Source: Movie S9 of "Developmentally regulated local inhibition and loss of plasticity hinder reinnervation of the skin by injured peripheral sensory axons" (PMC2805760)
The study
The authors cut peripheral arbors of trigeminal sensory neurons in the head skin of live zebrafish with a femtosecond laser, at different developmental stages, and film what the axons do afterwards.

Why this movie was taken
It belongs to a transplant experiment comparing axons that have neighbours (wildtype cells in a wildtype host) with isolated axons (wildtype cells in a neurogenin-1 morphant host, which lacks other somatosensory neurons). This is most likely the wildtype-host control cut at 78 hours post-fertilization; host and stage are not labelled. The white signal should be the fluorescent sensory-neuron reporter (GFP), showing cell bodies and axons; unlabelled neighbours would not be visible. Single panel of confocal projections. The yellow arrow in the first frame probably marks the cut site. Imaging generally lasted about 12 h or more; frame interval and scale are not given.

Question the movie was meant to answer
After the cut, what happens to the severed branches, and where does the injured axon grow relative to the skin it used to occupy?

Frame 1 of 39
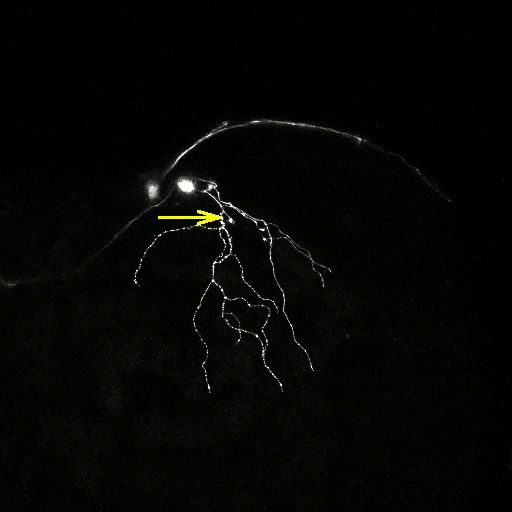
Trigeminal sensory neurons are reporting touch and damage from the larval head skin. Each has a cell body in the ganglion, a central axon to the hindbrain and a peripheral axon that branches freely in the epidermis (PMC8200473). Here the reporter fills one bright cell body whose arbor fans out over the skin, and a dimmer one nearby. A thin process leaves the bright cell on the side opposite its arbor and runs away past the dimmer cell; it is probably the bright cell's central axon. A second long, smooth process arcs over the head from near the dimmer cell, and its origin is not resolved. If this is the wildtype host, unlabelled neighbours also occupy this skin. In other work, sensory arbors repel one another, which limits their territories, so the experiment asks whether an injured axon can reclaim skin it has lost.

The arrow points to where one large branch leaves the stem, and no gap is visible there: the branch still joins the axon and holds its full territory. This may therefore be the neuron just before the cut, or so soon after that nothing has parted. The targeted branches are finely beaded, whereas the other branches of the same arbor look smoother. Beading could mean early injury or ordinary varicosities, and alone does not prove disconnection. A short twig ending in a bright bulb leaves the stem beside the targeted branch; it is a separate twig, not the cut end. The other branches supply adjacent skin and could also grow into any vacated area.

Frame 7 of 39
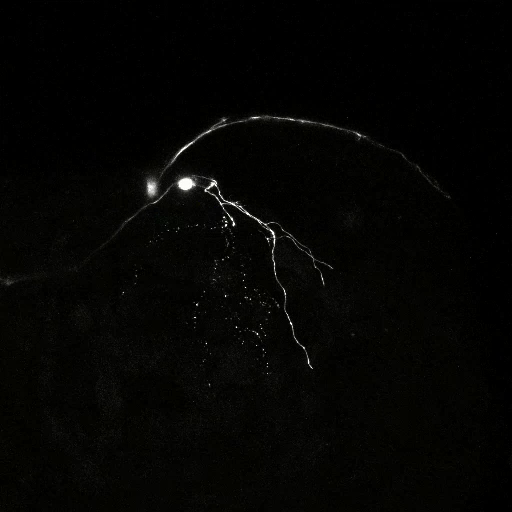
The severed branches have undergone Wallerian degeneration. Every beaded branch beyond the arrow has broken into separate dots that still trace its old path, so these branches are now cut off from the cell body. The neuron's picture does not change until this frame, so breakage is seen only as a finished result after an unknown delay; where it began, and how long the branches stayed whole, cannot be read here. In other work, a severed axon loses its supply of the NAD⁺-making enzyme NMNAT2 (PMC2811159), and SARM1 then drives energy failure, calcium entry and cytoskeletal breakdown. Fragmentation starts about three hours after cutting in zebrafish lateral line axons and somewhat sooner in trigeminal ones (PMC3780720). Most of the reporter signal in the lost territory has already gone, probably through dispersal and engulfment; in larval zebrafish skin, epidermal cells are known to take up such debris (PMC8200473).

The spared branches stay continuous, so degeneration is confined to the disconnected axon. On the cell-body side of the cut, the stem still ends in the bulb-tipped twig, which has lengthened by less than half and reaches the edge of the debris. Fine, filopodium-like twigs now stand along the spared trunk just beyond the cut stem, an early sign of sprouting. Neither the stem nor the spared branches have yet entered the vacated skin.

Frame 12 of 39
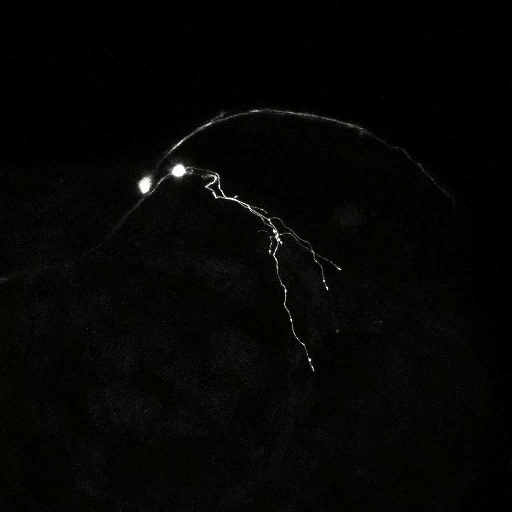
The injured neuron has withdrawn the stem that carried its lost branches, while its spared arbor has begun sprouting. The stem first advanced again by about a quarter in a single frame, its tip stretching along the edge of the fading debris. It then shortened with a small bulb at its tip and was gone by the frame before this one, back to its junction with the spared trunk apart from a tiny stub. This brief advance did not become regrowth. Retraction suggests that its growth cone failed to hold stable microtubules and adhesions; repulsion from unlabelled neighbours or a mature, less plastic axon state could each contribute, and this movie alone cannot separate them.

Debris clearance came first and was fast: about two thirds of the visible fragments vanished within one frame and nearly all within two, before the stem was gone. Skin cells probably engulfed them, with acidic phagosomes quenching the GFP. Remaining debris is therefore unlikely to be what blocks growth.

The sprouting has two sites. Along the spared trunk, most of the fine twigs come and go, but one lengthens quickly and runs beside the trunk toward the outer branches. At the main fork, a short twig that was already there lengthens toward the vacated skin, and new processes emerge beside it. They show that the neuron can still build branches, but all stay close to the existing arbor, and the denervated territory remains empty of labelled axons.

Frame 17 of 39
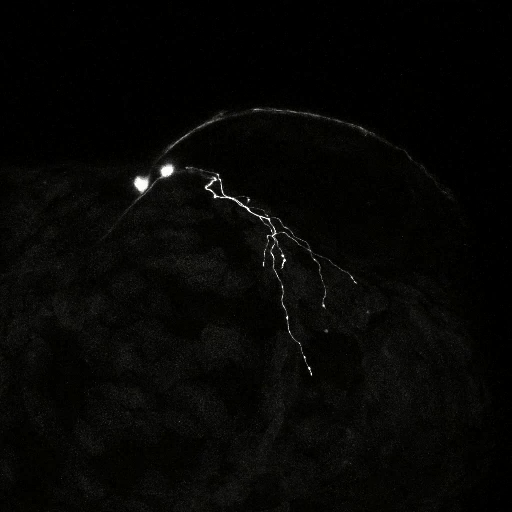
The injured neuron is now extending its spared arbor instead of rebuilding the lost one. Of the processes at the main fork, some have gone and two have lengthened, one on each side of the long spared branch. This is selective stabilization, probably by microtubules entering a few of the exploratory, actin-rich sprouts. Both grew mainly in the first two or three frames and then slowed; one keeps a swollen tip that briefly forked, as a pausing growth cone might. A smaller sprout has lengthened on the trunk nearer the cell body.

The two outer branches also advanced, faster at first, while the long branch barely moved. The neuron can therefore still grow axon, but unevenly, and its additions stay close to existing branches with no broad re-entry into the vacated skin. Local repulsion from unlabelled neighbours would fit, as would limited intrinsic growth. The fainter link to the cell body probably lies partly out of focus, since the arbor beyond it remains intact and growing.

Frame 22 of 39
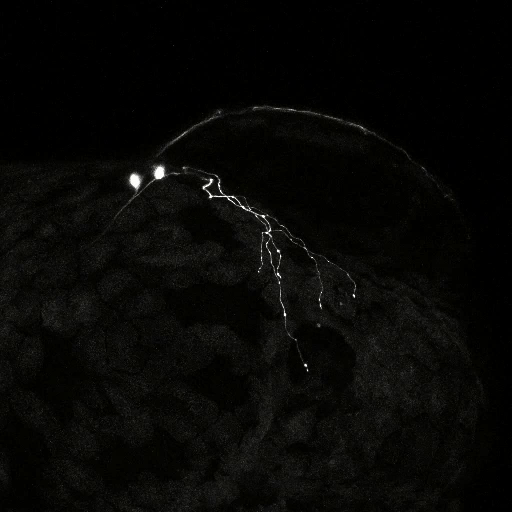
The injured neuron is still growing its spared arbor, but some of the new growth turns back onto the neuron's own branches. The paused, forked sprout at the main fork resumed, curved toward the long spared branch, and met it in projection within two frames; a bright point has marked the meeting place since, with no clear growth beyond it. The trunk sprout does the same at once: its tip comes down onto the trunk bundle within a frame and stays there as a small arch. Sister branches of these neurons usually repel on contact, so contact may have stalled both growth cones, though a projection cannot exclude passing at different depths.

The outermost branch advanced most, bending sharply as it grew, which fits local steering by skin or unlabelled axons. The other main-fork sprout crept forward, and the long branch's tip stayed put. None of this substantially refills the lost territory.

A thin process from the cell body toward the arbor is visible again, which supports a focus effect rather than a break. It runs toward both the upper strand and the thick, looped piece of original stem beside it, whose bright end can look free when the faint connection drops out of focus.

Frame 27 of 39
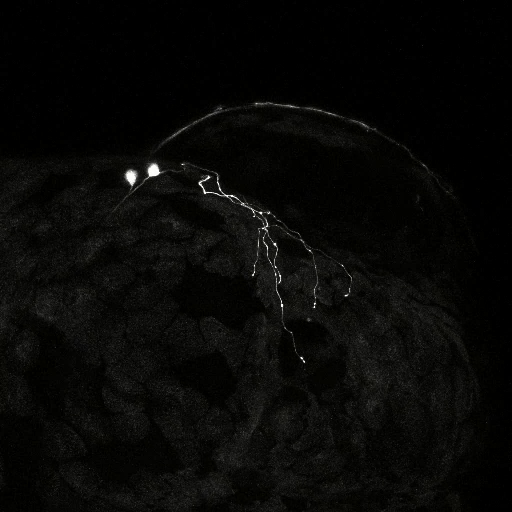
The injured neuron is slowing into small, local adjustments of its spared arbor rather than beginning to reinnervate. Allowing for a slight drift of the whole head, the largest gain is in the sprout that had met the long branch. It was not permanently stalled, as I suggested: its tip slipped past the meeting point and lengthened by about a quarter, running closely beside that branch without clearly crossing it. Contact may have deflected the growth cone, although such close company argues against strong self-repulsion, unless the two lie at different depths.

The other main-fork sprout keeps creeping forward toward the vacated skin. The outermost branch, previously the fastest, grows at less than half its former pace and its tip hooks inward. Its neighbour gains little, and the long branch adds no clear length. At the end a short twig stands on the trunk just above the main fork, and a bright swelling marks the base of the outermost branch, so new branching may be starting there. The lost territory remains almost entirely without labelled regrowth.

Tips of one neuron behave differently, so local cues or unequal cytoskeletal supply probably act alongside any cell-wide growth limit. Unlabelled neighbours could provide such cues, but remain unseen.

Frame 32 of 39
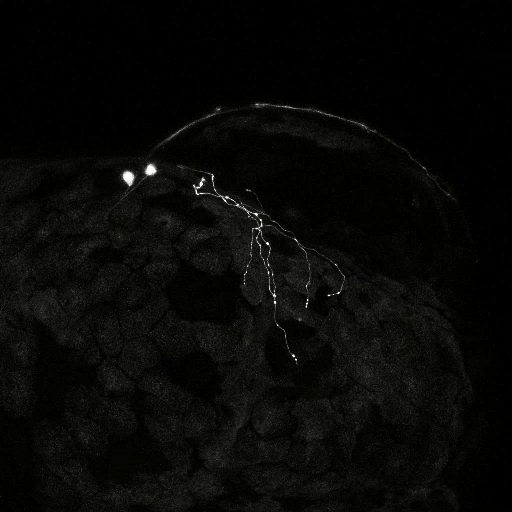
The injured neuron is still making new branches, so the slowdown was at individual tips rather than a general stop. A side sprout has emerged from the swelling at the base of the outermost branch, just above the main fork, pointing away from the rest of the arbor. It lengthened in every frame, then bent sharply at its tip, as a growth cone does when it samples or meets something. Local actin assembly probably opened the branch and microtubule entry sustained it.

The outermost branch keeps adding slowly to its hooked tip, which now heads back toward its sister branch. Unlabelled axons could be turning it, as could skin cues. The creeping main-fork sprout gains slowly. Its partner extends farther alongside the long branch and comes back onto it in projection, further weakening the case for strong self-repulsion there. The looped piece of original stem near the cell body, which is not a new sprout, becomes kinked and uneven; a change in tension or in the depth of that loop would do this. The long branch's tip stays put.

Growth capacity therefore persists, yet it yields short, redirected additions, not broad reinnervation.

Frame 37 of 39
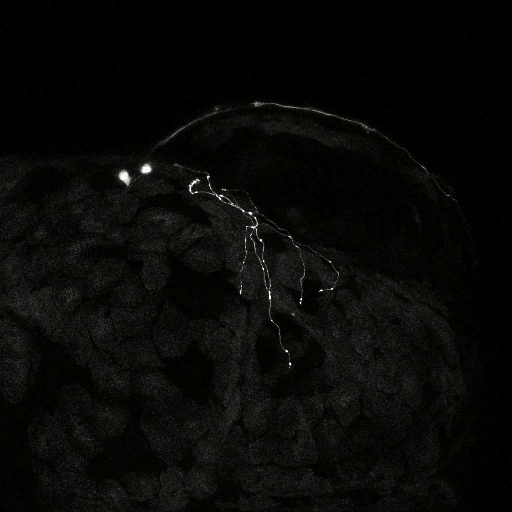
The injured neuron keeps spending its growth within or next to its own arbor. The new side sprout, which had pointed outward, has turned fully back toward the cell body. It lengthened rapidly over the first three frames, running alongside the trunk, then slowed to a near halt a short distance from it. Repulsion from the trunk could have slowed it, but so could a skin cue or an unseen neighbour, and the projection cannot show their depths.

Elsewhere growth is slow. The creeping main-fork sprout extends steadily into the near edge of the vacated skin, and the outermost branch inches farther inward. The long branch also gains slightly at its tip, so even that growth cone is not permanently arrested. The looped original stem near the cell body smooths its kinks into a rounded hook; it is an old segment changing shape, probably as tension and adhesion shift, not an axon tip gaining or losing ground.

The vacated skin still shows no broad reinnervation. Axon assembly is evidently working; what seems limited is where growth goes and how long it lasts. That fits inhibition from neighbours, reduced plasticity with age, or both; only the isolated-axon comparison can separate them.

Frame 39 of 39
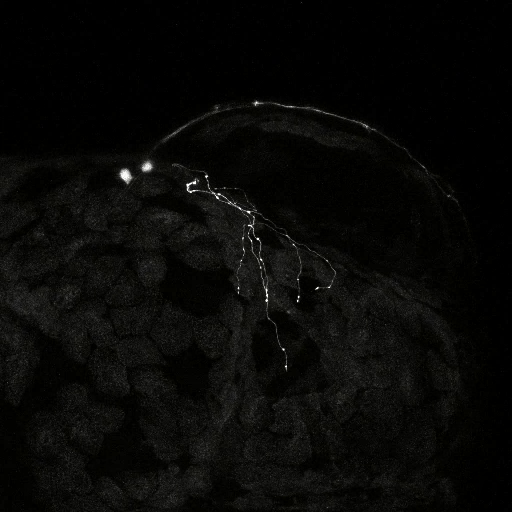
The injured neuron ends the movie with its clearest growth directed at itself. The side sprout moved again: its thin tip closed most of the remaining gap to its own trunk near the cell body in one frame, then made no further gain in the last. A narrow dark space still separates them, so contact is not shown. If both lie at the same depth, the trunk was not repelling it strongly at long range, but repulsion acting at close quarters could have stopped it; the movie ends before any contact, withdrawal or crossing could follow.

The looped original stem has gone from a smooth hook back to sharper kinks without changing its place in the arbor, so this old segment is still being reshaped. The other tips barely change.

Across the movie, the severed branches degenerated and were cleared, the stem that carried them retracted, and the spared arbor made limited additions, leaving the lost territory largely without labelled regrowth. Neuron survival and debris removal were therefore not enough for reinnervation. Inhibition by unlabelled neighbours and age-related loss of plasticity both remain plausible; the isolated-axon comparison must distinguish them.

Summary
Trigeminal neurons sense touch through axon branches that depend on supply from the cell body. Without a frame interval, times are frame numbers. Frames 1 to 6 hold a single picture in which the targeted branches are beaded but still attached, so it may predate the cut. By frame 7, after an unknown delay, they had broken into fragments, while the spared branches stayed continuous, as expected for Wallerian degeneration. Nearly all remaining fragments vanished by frame 9, probably into epidermal cells, as known from other zebrafish work (PMC8200473). The stem that had carried them, ending in a bulb-tipped twig, lengthened until frame 8, then retracted by frame 11.

The neuron then grew from its spared arbor. Fine twigs stood on the trunk from frame 7, sprouts lengthened at the main fork from about frame 9, and a few kept growing through most of the movie. The outermost branch advanced, then hooked inward from about frame 25. A side sprout arose at frames 27 to 28, turned toward the cell body, and stopped just short of its own trunk by frame 39. Growth capacity therefore persisted, but produced short, redirected additions. Selective stabilization by microtubules is a likely mechanism, not something this movie shows.

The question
The severed branches fragment and are cleared, which frames 7 to 9 show clearly. The stem on the cell-body side of the cut advances briefly, then retracts instead of regrowing (frames 7 to 11). The spared arbor adds branches, mostly within or beside its own territory (frames 7 to 39). One main-fork sprout probably enters the near margin of the vacated skin, but most of that skin lacks labelled axons at the end. Trigeminal branches cut at 78 hours in another study likewise grew a little and avoided the vacated skin (PMC3101194).

The movie therefore answers descriptively what happened to this neuron, but only partly answers the question. It cannot show whether unlabelled axons filled the space, or whether neighbours or lost plasticity limited regrowth. Host and stage are unconfirmed, and this is one neuron.

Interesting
1. The fragments left at frame 7 disappeared almost together across the arbor: about 54 could be counted at frame 7, 16 at frame 8 and 6 at frame 9. Skin cells may share a trigger for engulfment, or their phagosomes may quench GFP at similar times. I am fairly sure of the timing in frames, unsure of the cause. Film at shorter intervals with an acid-stable axon reporter and labelled epidermal phagosomes.

2. Sister branches ran side by side or overlapped (frames 18 to 39), although they usually repel. Injury may weaken self-repulsion, or the branches may lie at different depths. I am moderately sure of the close company, unsure of contact; the late side sprout in fact stopped just short. Examine the z-stacks and compare uncut arbors of the same age.

3. Sprouting on the spared trunk and main fork became prominent as debris cleared (frames 7 to 12), although one fork twig was already present at frame 1. Diverted axonal supply, or a signal from engulfing skin cells, might promote it. In Rohon-Beard neurons, cutting raises tip movement above that of uninjured axons (PMC3101194), so injury is a reasonable cause, but this movie has no uncut control. Regrowth of trigeminal axons reportedly keeps its schedule when WldS delays degeneration (PMC3780720), which argues against debris as the timer; testing whether this spared-branch sprouting also keeps its schedule would settle it here.

